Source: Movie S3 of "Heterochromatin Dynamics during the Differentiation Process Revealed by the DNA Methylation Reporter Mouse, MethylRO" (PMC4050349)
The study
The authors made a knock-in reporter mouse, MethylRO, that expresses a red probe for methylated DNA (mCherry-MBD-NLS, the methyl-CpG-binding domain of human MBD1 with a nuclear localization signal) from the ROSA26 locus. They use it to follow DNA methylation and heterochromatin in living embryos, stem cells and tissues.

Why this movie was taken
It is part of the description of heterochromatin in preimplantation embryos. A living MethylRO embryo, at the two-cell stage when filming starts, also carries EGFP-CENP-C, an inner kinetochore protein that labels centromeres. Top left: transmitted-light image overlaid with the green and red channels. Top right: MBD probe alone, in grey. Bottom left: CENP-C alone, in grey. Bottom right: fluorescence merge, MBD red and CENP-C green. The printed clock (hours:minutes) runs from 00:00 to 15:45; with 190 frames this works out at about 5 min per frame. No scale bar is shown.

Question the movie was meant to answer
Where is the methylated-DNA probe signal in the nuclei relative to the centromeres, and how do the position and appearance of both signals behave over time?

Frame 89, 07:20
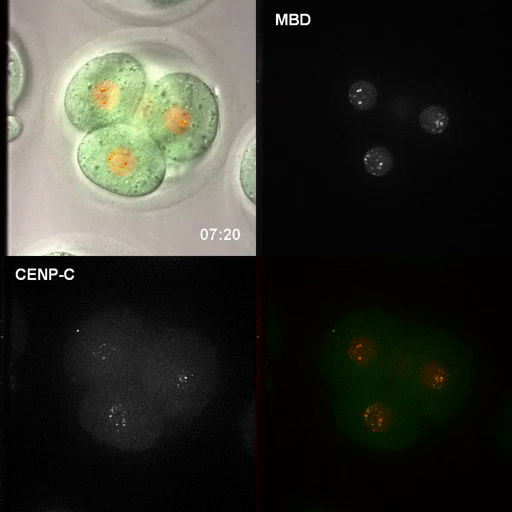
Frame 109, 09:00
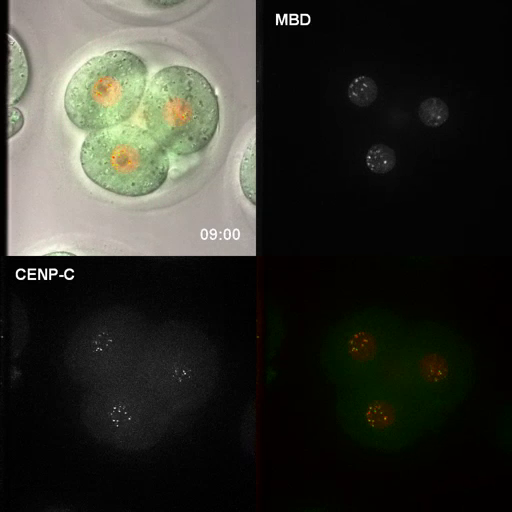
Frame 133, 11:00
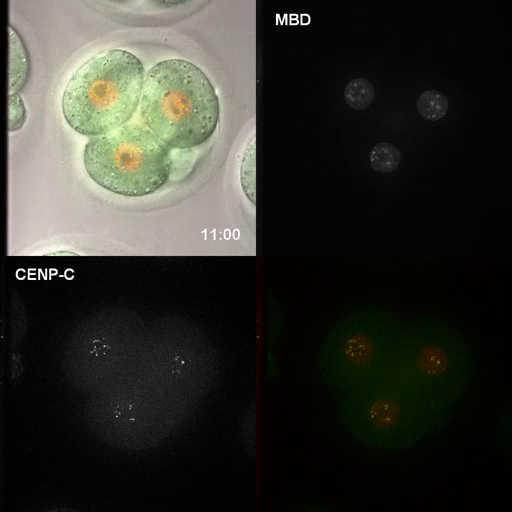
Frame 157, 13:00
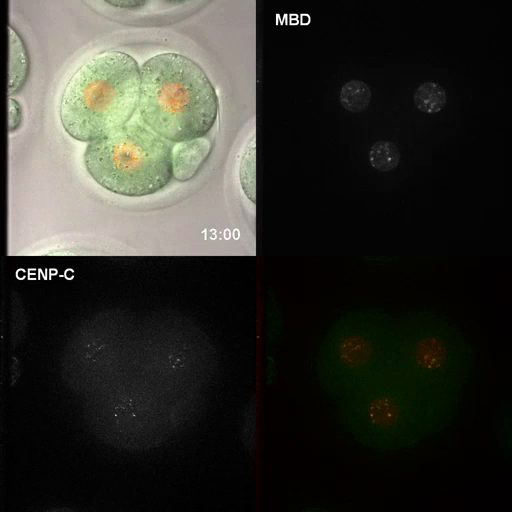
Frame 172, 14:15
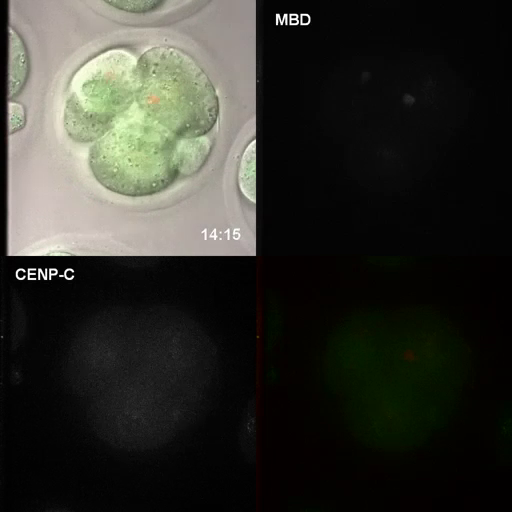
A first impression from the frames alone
Methylated foci fade and return while centromeres stay crisp, in order of birth. Seen: MBD foci lose contrast over the nucleoplasm, weakest at about 09:50 in the older nucleus, 10:20 in the outer younger and 10:45 in the inner younger, then return by about 12:05. CENP-C puncta stay sharp and nuclear edges stay intact. Loss of one marker alone argues against rotation, depth or bleaching. Established: another embryo of this study shows MBD foci weakening as PCNA foci form on them. Inference: satellite DNA replication transiently reduces probe focusing, by decompaction, fork displacement or half-methylated DNA. The MBD trace could then serve as a label-free S-phase clock for single blastomeres.

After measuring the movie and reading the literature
Methylated-DNA spots fade while their DNA is copied
In two living four-cell mouse embryos, the bright spots of a methylated-DNA probe faded in all six nuclei measured and partly returned in five before division; in the three nuclei of the one embryo with a replication marker, the fade came as the copying machinery sat on the spots.

What cannot be tested here comes first: S phase was not blocked, the movies may be single planes or projections, and the CENP-C embryo has no replication marker. Cause and mechanism are therefore inferred.

Pericentromeric satellite DNA is heavily methylated, so the MBD probe gathers there as bright foci beside CENP-C. In Movie S3 focus contrast falls by about 38-64% in 3 of 3 nuclei, is lowest at about 09:55, 10:25 and 10:50, and regains 27-82% of the loss (second segmentation; recovery intervals above zero). CENP-C shows no matching dip in two nuclei; in the inner one it slides by 17%, and MBD at its centromeres is noisy. The nuclear mean only drifts, so the probe appears to spread within the nucleus. Bleaching is excluded and focus change is unlikely.

Movie S4 has the same reporter with PCNA. In 3 of 3 nuclei contrast roughly halves, each within 20 minutes of its own peak of PCNA foci, as the two patterns go from nearly uncorrelated to 0.70-0.81 and back. The minima come 15-85 minutes after the colocalisation peak. This supports a replication link, in one embryo. The return is clear in one S4 nucleus, small in another and absent in the third. Over both movies it is present in 5 of 6. In those five a second loss follows about 5-30 minutes before envelope breakdown; CENP-C contrast falls then as well, so that step is not specific to the probe. Decompaction, displacement by forks and a lag of half-methylated DNA cannot be separated.

Birth order is not a rule: S3 sisters differ by 45 minutes, and in S4 the first nucleus to fade was born later than another and enters mitosis last. The fade might report satellite replication, but it is not a clock for birth or mitosis.

The paper reports late-S PCNA colocalisation but assigns weakening to G2. By my by-eye matching, Figure 5G skips the minimum and most of the return, and its 'late G2' still lies about five minutes before envelope breakdown. Two two-cell nuclei also keep their foci until the last few frames, although S4 'top' does fit weak foci throughout G2. Figure S2 shows no S-phase series.

The kind of event is known: Chagin and colleagues saw reversible loss of MeCP2-YFP density in replicating chromocentres of mouse myoblasts. What is left is an embryonic case, in six nuclei of two embryos, and a better timing of when the foci weaken.

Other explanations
1. Rotation, focus or depth: about 6%. Against: CENP-C stays sharp in 2 of 3 S3 nuclei and PCNA foci stay visible in S4; staggered within shared frames; 6 of 6 nuclei. For: the inner nucleus loses 17% of CENP-C contrast; projection or single plane is not stated for these movies; a fourth nucleus is blurred.
2. Bleaching, expression or display scaling: about 2%. Against: contrast returns in 5 of 6; nuclei in the same frame differ in timing.
3. The paper's reading, weakening from G2: about 7% for the main fall. Against: in S4 3 of 3 nuclei fall while PCNA is on the foci. Foci also persist until one to a few frames before breakdown in 2 of 2 two-cell nuclei (contrast 0.25 at frame 4, breakdown 6; 0.26 at frame 16, breakdown 19). For: S4 top fits 'weak through G2'.
4. Focus motion or de-clustering: about 5%, may contribute; few large foci become more small ones, by eye.
5. Within replication, untested and my judgement only: decompaction about 50%, half-methylated DNA lag 30% (minima fall late in or at the end of PCNA colocalisation in 2 of 3), displacement by forks 20%.

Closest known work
PMC6949026 (Chagin 2019; relevant section opened): live mouse C2C12 cells, MeCP2-YFP with PCNA and CENP-B. Same: a methyl-CpG-binding reporter beside a centromere marker, reversible loss of density as chromocentres replicate in late S. Different: myoblasts, mainly larger chromocentres, which remain visible. Left as new: the same kind of event in four-cell embryos with a bare MBD probe, where contrast over the whole nucleus falls by about 37-64% (6 of 6 nuclei), and its separation from the pre-mitotic loss (5 of 6).
PMC4050349 (source, opened): PCNA colocalisation in late S, weakening assigned to G2.
PMC5511286 (zebrafish MBD reporter; keyword passages only): no S-phase dip in those passages.
PMC3517311 and PMC10953577: search abstracts only, not opened.

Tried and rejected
Two segmentations failed for the older nucleus before frame 103 (merged with its blurred sister; lost tracking); replaced by backward tracking with a fixed disc. Birth order as a rule: fails in S4. Fade as predictor of mitosis: fails; half-fall to envelope breakdown is 61, 50, 44 (S3) and 63, 36, 40 frames (S4 top, left, right). Return in every nucleus: fails in S4 top. Second loss specific to MBD: fails, CENP-C falls as well. ESC movie S5 as a negative control: no S-phase marker, too short. S1: hourly, too coarse.

